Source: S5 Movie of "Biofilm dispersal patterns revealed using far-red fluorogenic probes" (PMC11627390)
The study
The authors label living Vibrio cholerae with a fluorogen-activating protein that lights up a far-red dye, film whole biofilms by spinning-disc confocal microscopy (100x objective), and study how cells leave them (dispersal) in wild type and in mutants.

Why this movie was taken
It is the representative timelapse of the ΔrbmB mutant, which lacks RbmB, an extracellular lyase proposed to digest the matrix polysaccharide. Cells carry the dL5 protein in the periplasm and are grown with the cell-impermeable dye MG-2P, so the signal (shown in magenta) marks the cell periphery. Left panel: one x-y slice, scale bar 10 µm. Right panel: x-z (side-on) projection. Cultures were static, at 30°C; imaging began about 9.5 h after dilution. Z-stacks were taken every 10 min; the printed clock runs from 00:00 to 13:50 hrs. Whether its zero is the start of imaging or the time of peak biomass is not stated for this file.

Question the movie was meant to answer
In a biofilm lacking RbmB, do cells leave over time, how many and from where, and how do the cells that stay move?

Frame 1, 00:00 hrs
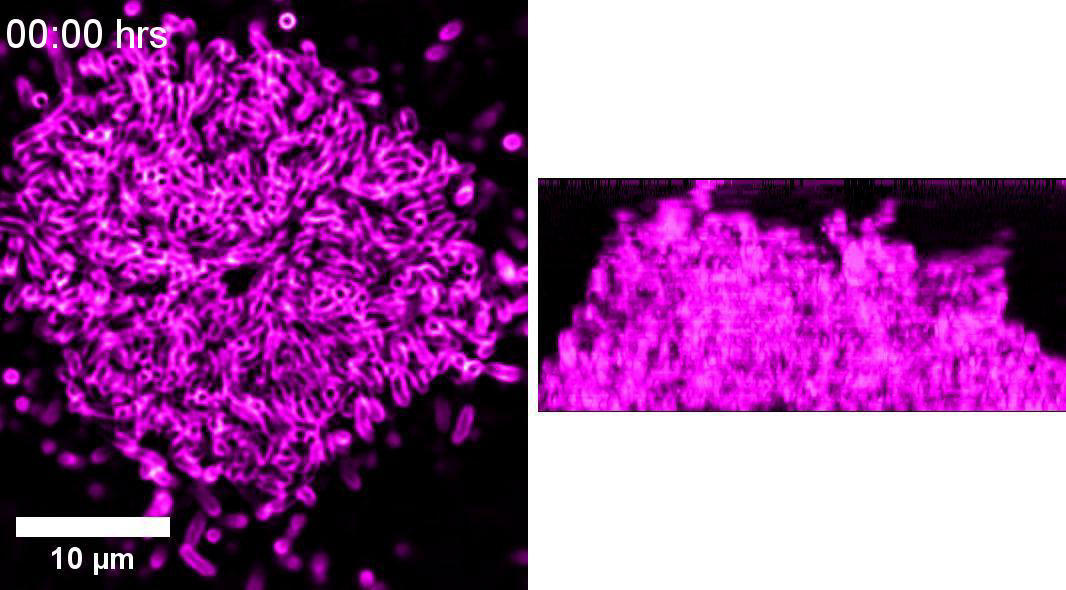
This Vibrio cholerae biofilm is a dense, mature community, with rods packed nearly side by side across a mound about 30 µm wide. The cells hold together by secreting Vibrio polysaccharide (VPS), while matrix proteins link cells to one another and to the surface. In earlier work, falling c-di-GMP, driven by starvation and high cell density, shuts down matrix production, the protease LapG releases adhesins, and RbmB cuts VPS [PMC11637428], which is thought to let cells escape. This mutant lacks RbmB, so the movie tests whether undigested polysaccharide holds cells back after the other release steps have run.

MG-2P lights up dL5 in the periplasm, so each cell appears as a hollow outline; the unlabelled matrix and fluid presumably fill the dark gaps. Most rods in the slice lie flat or slanted, many pointing outward at the rim, while clusters of small rings in the interior are cells standing roughly upright and cut across. In side view the colony is filled from base to a ragged top, with no hollowed core; the small dark gap near the middle of the slice is local. Scattered cells surround the mound, but one frame cannot say whether they have left it, are swimming past, or settled independently. Dispersal is therefore not yet established.

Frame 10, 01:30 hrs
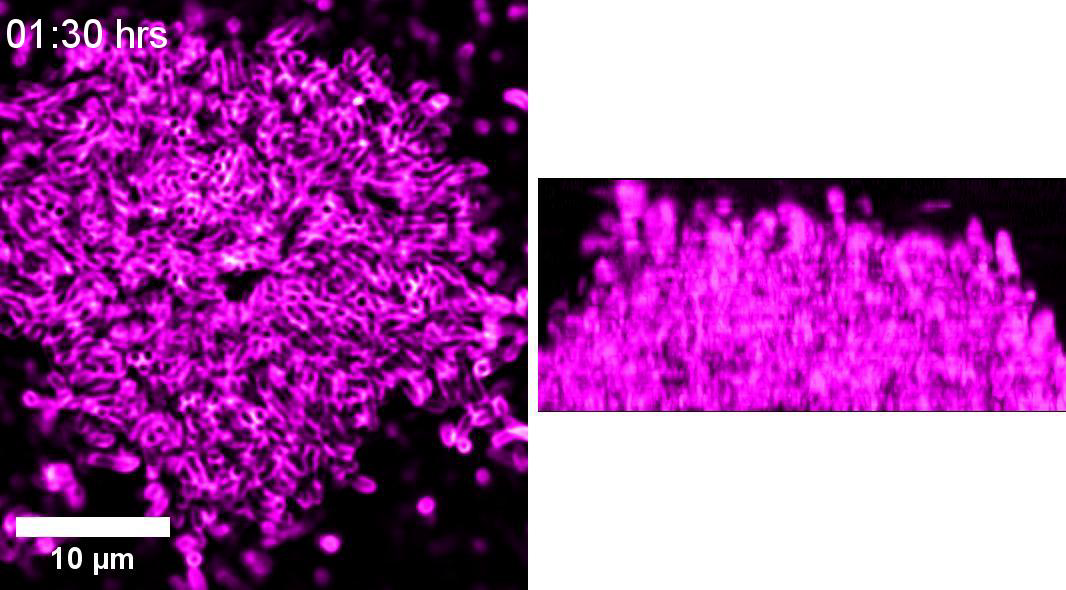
The biofilm is still growing, so through these 90 minutes building outpaces any loss. Its footprint expands by about 11%, its side-view area by about 10%, and cells inside pack more tightly until about 01:20, so division and matrix production are probably still running. The mound stays filled from base to top, and a notch high on one flank fills in. The small gap near the centre keeps its place and does not open into a cavity, and one upright cell at the rim, seen end-on as a ring, keeps nearly the same position from 00:20. That cell is therefore probably tethered by matrix.

Rods at the periphery reorient and small groups gather just outside the dense mass, some of them staying attached for several frames. Division, cells settling from the medium, or cells partly loosened but caught on uncut VPS could each produce these groups, and frames 10 min apart cannot separate them. Retention fits the absence of RbmB, but does not yet show it: this colony has simply not started to shrink.

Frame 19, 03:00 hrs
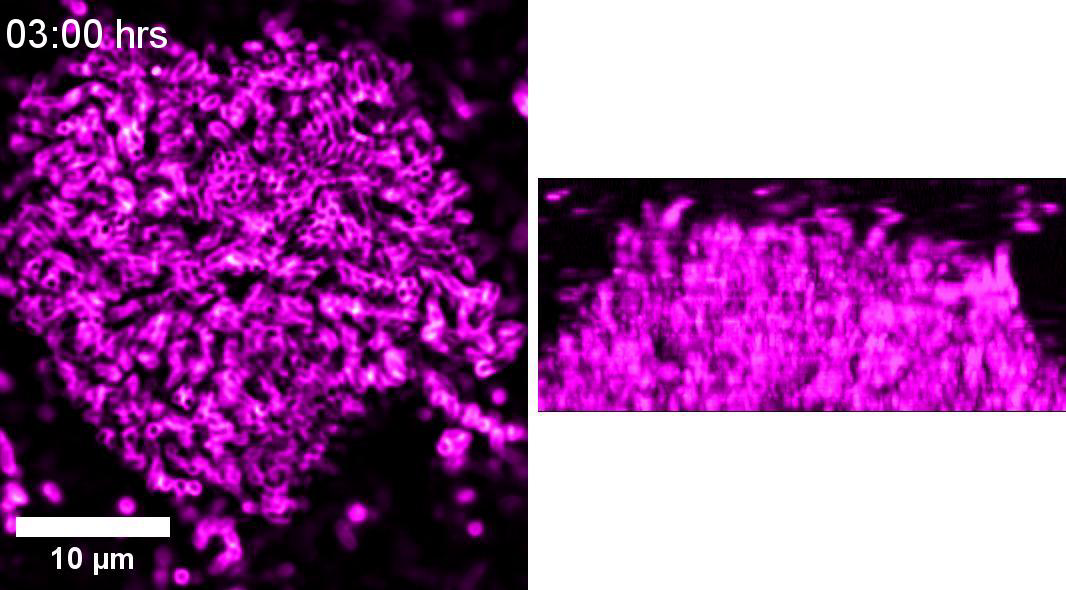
The biofilm passes its peak and begins to loosen, inside as well as at its edge. Seams between interior rods widen steadily from about 01:30, so the cell-free share of the interior rises from about 19% to 28% by 03:00. The footprint holds until about 01:50 and then draws in, ending nearly 9% smaller, with a rounder outline and one steeper flank. Interior loosening therefore starts at least as early as rim retreat. Departing cells, weakened cell–cell links or matrix swelling could each open these seams; swelling alone would not also shrink the mound.

Loss is patchy. The upright cell at the rim still holds its place while its neighbours reorient and thin out, and a patch of upright rods remains closely packed, so strong local tethers persist. A loose string of cells lines up beside the flank at 03:00, too briefly to show that VPS holds it. Brief horizontal streaks above the mound, probably swimming cells caught in single planes, become common from about 02:20–02:50 and show motile cells nearby but not where they came from. The bulk remains, so dispersal without RbmB is at most partial so far.

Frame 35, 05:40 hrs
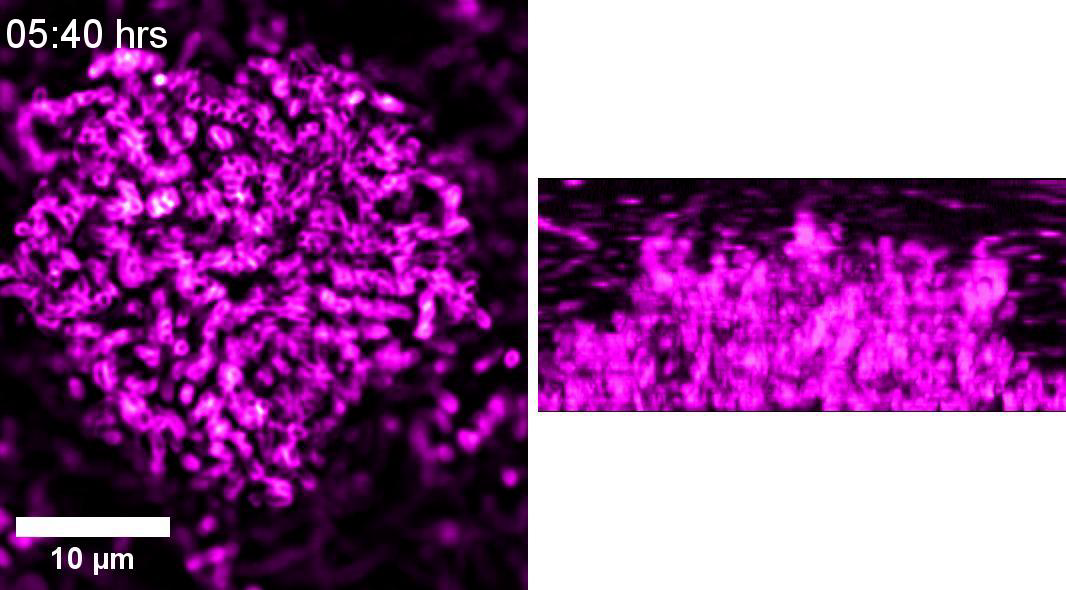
The biofilm is now losing cells slowly from its outside, while most of the mound stays put. Its footprint and its side-view area each shrink by about 12%. In side view the upper flank is stripped back step by step until a steep-sided core stands above a low shelf of cells near the base, so the cells closest to the surface are probably held better. The string beside the flank breaks into scattered cells, so whatever tethered it was weak or temporary. More streaks cross the fluid above, consistent with more swimmers, though some may come from neighbouring colonies.

Inside, dark seams widen until about 03:50 and then stop spreading, and the patch of upright rods loses its tight order, so the strong tethering I inferred there did not last. The upright rim cell is last seen as a ring at 03:10; from 03:30 a bright flat cell occupies its place, so it has probably tipped over. About 4 µm further in, a different, flat rod at the rim barely moves, and nor do two bright bodies in the interior, each probably a tight clump of cells. Cell–cell links are probably failing unevenly, with uncut VPS perhaps still confining cells that have room to turn. Cells can therefore probably leave without RbmB, but no hollow core has formed and most remain.

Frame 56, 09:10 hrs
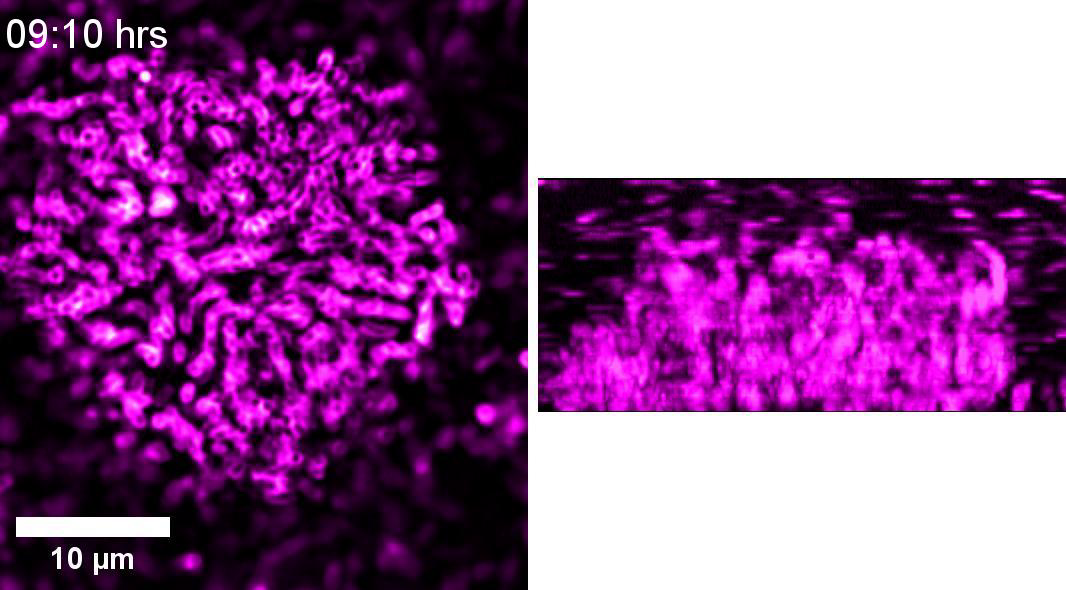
The biofilm has nearly stopped shedding cells, and what is left behaves like a caged community. Over three and a half hours the mound keeps its height, and its footprint and side-view area shrink by only about 3%. Short streaks still fill the fluid above, so motile cells are present, but the mound shrinks little in return.

Inside, cells mostly hold their neighbours, and the arrangement of the core changes less each hour. The flat rim rod, the parallel rods beside it and the bright interior pair stay recognisable for hours, especially after about 07:00, while other rods turn in place. In the centre and lower half, many now lie lengthwise in bent files separated by sharper dark seams. Uncut VPS could let cells pivot into space left by lost neighbours but stop them travelling. Stillness alone does not show this, because the few cells left in the study's wild-type biofilm also settle into fixed places; surviving adhesins or low activity in starved cells could hold both.

One earlier inference weakens: on one flank the basal shelf has thinned to a few cells, so being near the surface does not guarantee retention.

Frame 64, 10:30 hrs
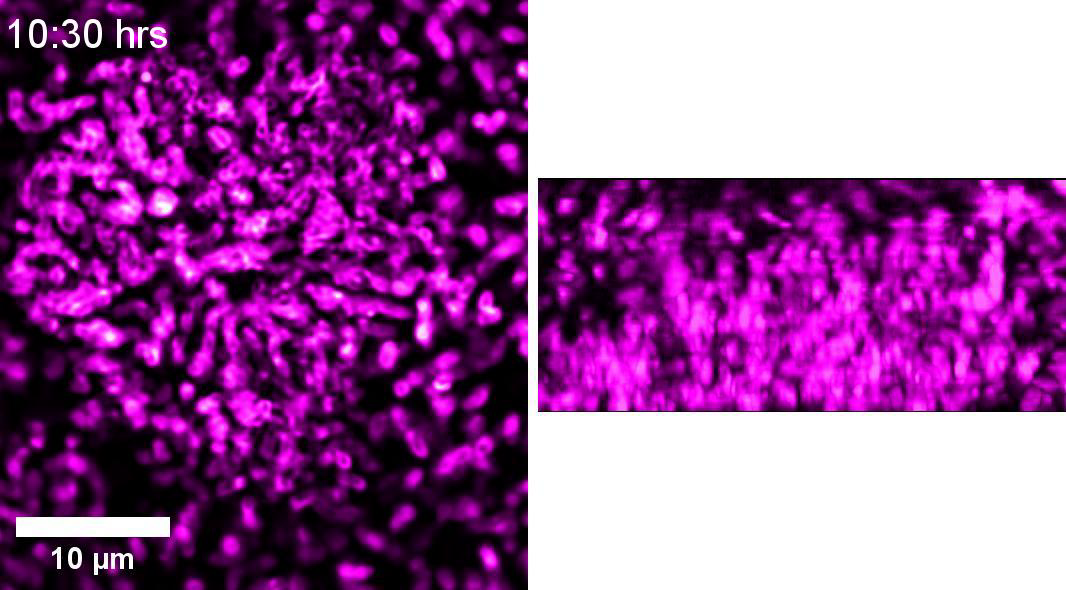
The biofilm's surroundings have changed far more than the biofilm itself: between 09:20 and 09:40 a loose crowd of cells fills the fluid beside and above it, and stays. A strand of cells hangs above the shelf at 09:20, just before the crowd arrives. The mound shows no matching loss, so most newcomers probably came from the surrounding culture. The horizontal streaks give way to cells spanning several planes, so these cells barely move during a stack, and loss of swimming is the likeliest reason. The study's wild-type biofilm shows the same switch at 09:40, and RbmB is present there, so uncut VPS trailing from the cells is not needed to explain it. V. cholerae and its relatives can shed their flagella when nutrients run out [PMC6424402], but nothing here reports flagella. The newcomers change place between every pair of stacks, so they are not attached.

The core remains caged. The flat rim rod, its neighbours and the bright interior pair hold position, while a few rods below the rim rod disappear and the lower edge loosens. Total cells in view therefore no longer measure retention.

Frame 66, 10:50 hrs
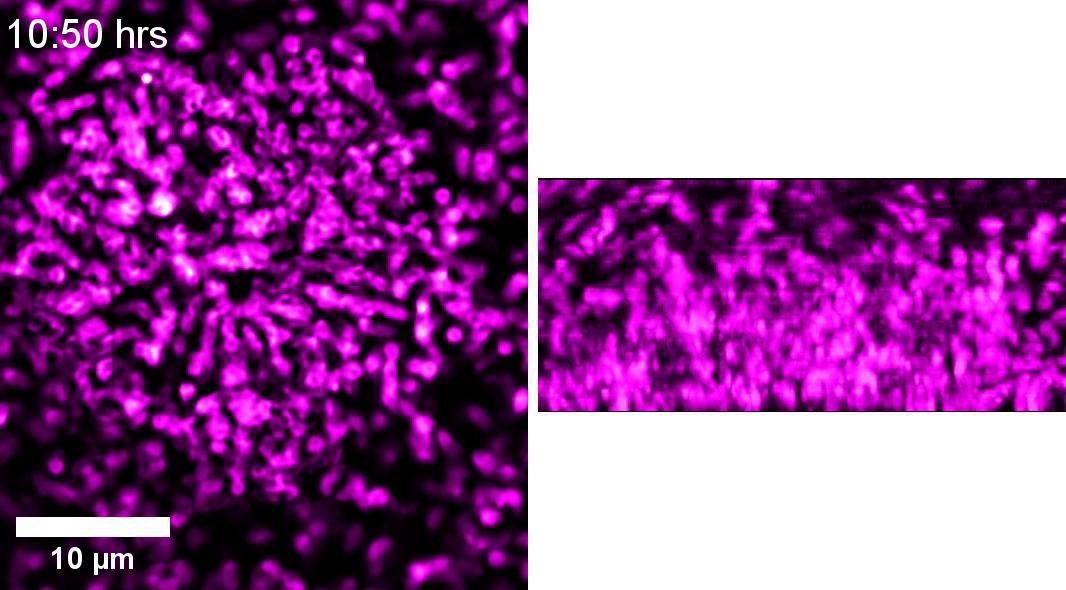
The core still holds its cells while the loose crowd around it turns over, so the two populations remain mechanically distinct. The flat rim rod, the parallel rods beside it, the bright interior pair and the files fanning out below the central gap all keep their places. Around them, almost no outlying cell can be matched from one stack to the next. The crowd above the thinned flank becomes sparse at 10:40 and dense again by 10:50.

In that refilled crowd, several cells slant in the same direction in side view. Cells drifting together while the stack was recorded would look like this, as would a tilted raft of loosely linked cells; either suggests shared motion through fluid or loose matrix rather than independent swimming.

A tall bright column of cells on the opposite flank looks interrupted at 10:50. The side view is a thin slice, so the column may only have bent out of it, and this is not evidence that the group has left. The core shows no new opening.

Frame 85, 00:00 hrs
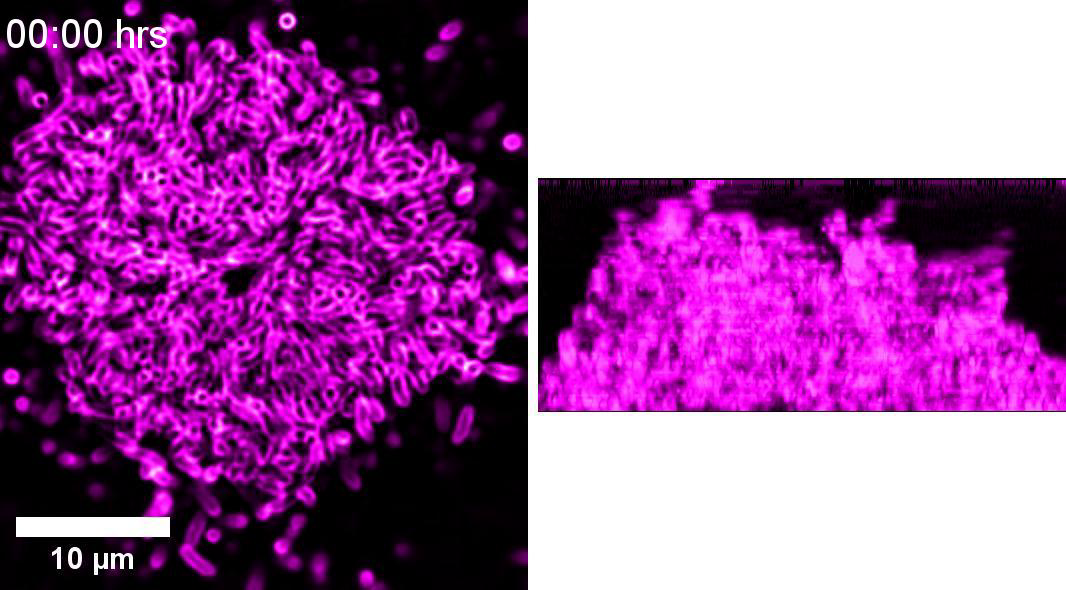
The biofilm does not rebuild itself: the clock returns to 00:00 because the recording has restarted. In the last hours before that, the core stays caged while the surrounding crowd keeps turning over. The fan of rods below the central gap, the bright interior pair and the flat rim rod can still be followed to the end, and the core's pattern barely changes from one hour to the next. The stained area inside nevertheless shrinks and one of the bright pair slowly dims, so cells are probably shrinking or losing signal in place rather than leaving. The rim rod shows two bright ends, more separate from 12:20; it may be dividing, it may always have been two cells, or dL5 signal may be gathering at its poles.

Set against the start, the community has gone from tightly packed hollow outlines to a sparser network of filled, apparently shorter cells, perhaps shrunken by starvation, though the crowd may blur their outlines. Without RbmB, cells leave from the edge and the interior thins, but much of the core remains. That fits uncut VPS hindering escape; one mutant colony cannot prove it.

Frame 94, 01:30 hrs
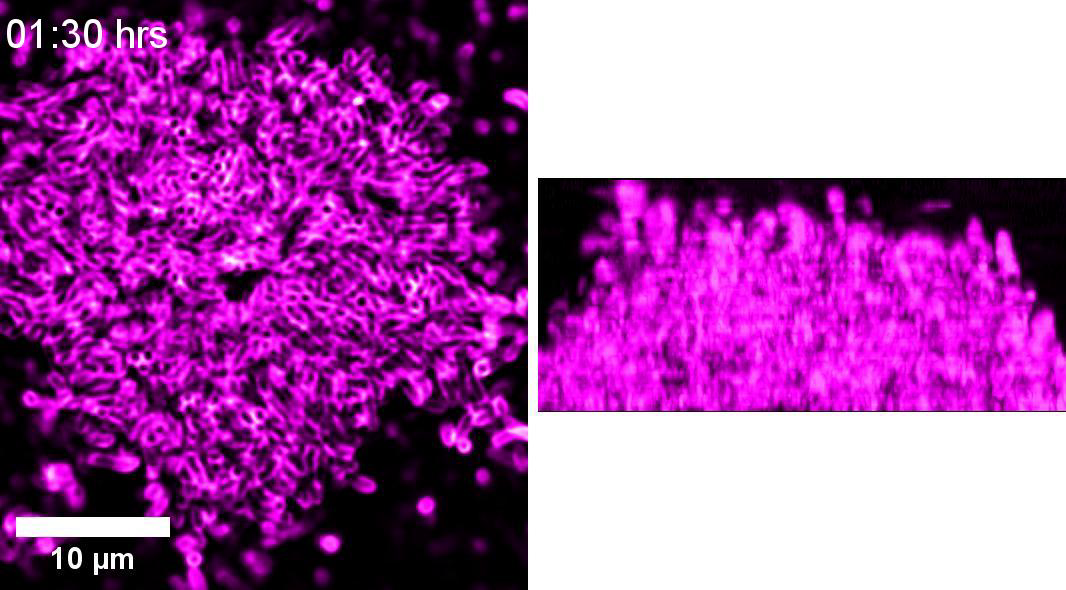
This is the first 90 minutes replayed, so it adds no new time points. With the outcome known, it shows the biofilm's last growth before it starts to shrink. The mound widens and fills from base to top, the central gap keeps its size, and a notch in one upper flank fills in during the first 40 minutes. Side-view area peaks near 01:10, so the printed zero comes before this colony's peak, and growth outpaces departure for most of the interval.

The rim is already the most mobile part. Rods there swing outward, and beyond them a small group changes membership and orientation from stack to stack without detaching as a whole. These cells are probably only partly tethered, which would make the edge an easy place to leave even with VPS uncut; newly divided or arriving cells could look similar.

One cell at the rim is a clear ring from 00:20 to 01:30, so it stands upright and stays put while its neighbours swing, which suggests an anchor of its own.

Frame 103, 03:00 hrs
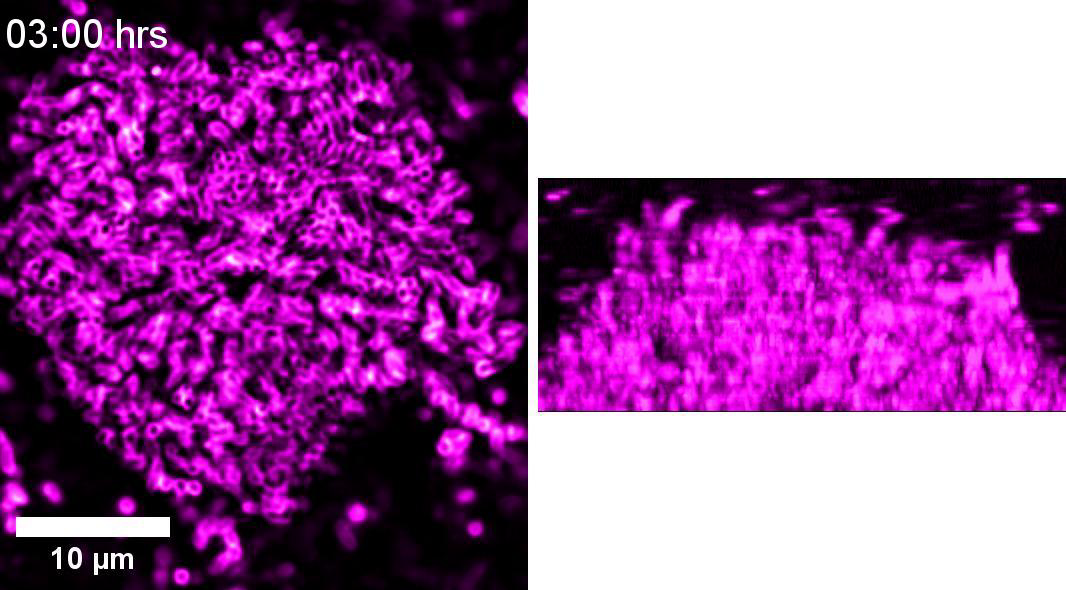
This second pass through the same 90 minutes clarifies the order of loosening: the biofilm's interior starts to open no later than its rim retreats. Gaps between interior rods grow from about 01:30 and keep growing to 03:00, while the footprint does not fall until after about 01:50. Cells along the lower flank then draw back into a smoother edge from about 02:20. Links between neighbours are therefore probably weakening throughout the mound as the edge gives way; a small focus shift could exaggerate single frames but not a steady trend. The central gap stays local, and the upright patch remains tightly packed.

Swimmer-like streaks appear beside the mound at 02:20 and become more numerous by 03:00. This fits cells regaining motility as matrix production falls, although their origin remains unseen.

The string beside the flank is a rearranging group that lines up only by 03:00. The ring-shaped rim cell stays in place but looks increasingly oblique from 02:20: it is probably held at one point yet free to pivot. By 03:00 a separate bright rod lies flat about 4 µm inside it.

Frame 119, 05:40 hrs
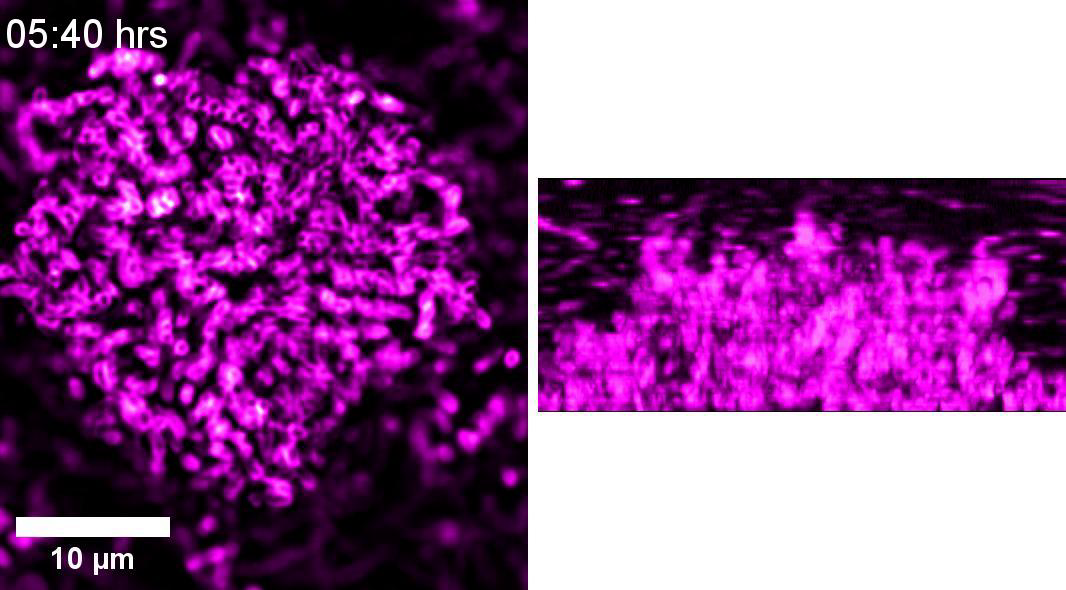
Replayed with the outcome known, this interval shows the biofilm losing cells gradually from its flanks while the core stays rooted. In side view, one sloping flank has become a step by about 03:50 and a steep wall above a basal shelf by 05:10, so cells partway up the slope go first. Swimmer-like streaks multiply beside that wall over the same period, which fits regained motility but does not identify those cells as the leavers. The interior stops opening at about 03:50, so later loss is mainly from the outside.

Release is uneven at the single-cell scale. Just outside the rim, where the upright ring stood until 03:10, a bright flat cell or pair holds its place from 03:30, so the ring has probably tipped over without leaving. One end of the pair goes by 05:10, and the rest fades but is still there at 05:40. A bright rod about 4 µm further in stays put. Behind the outermost rods, a small gap opens from about 04:50 and is still enclosed at 05:40, so the edge does not simply peel from outside inward. Uncut VPS or surviving adhesins probably still anchor some of these cells, even beyond the rim.

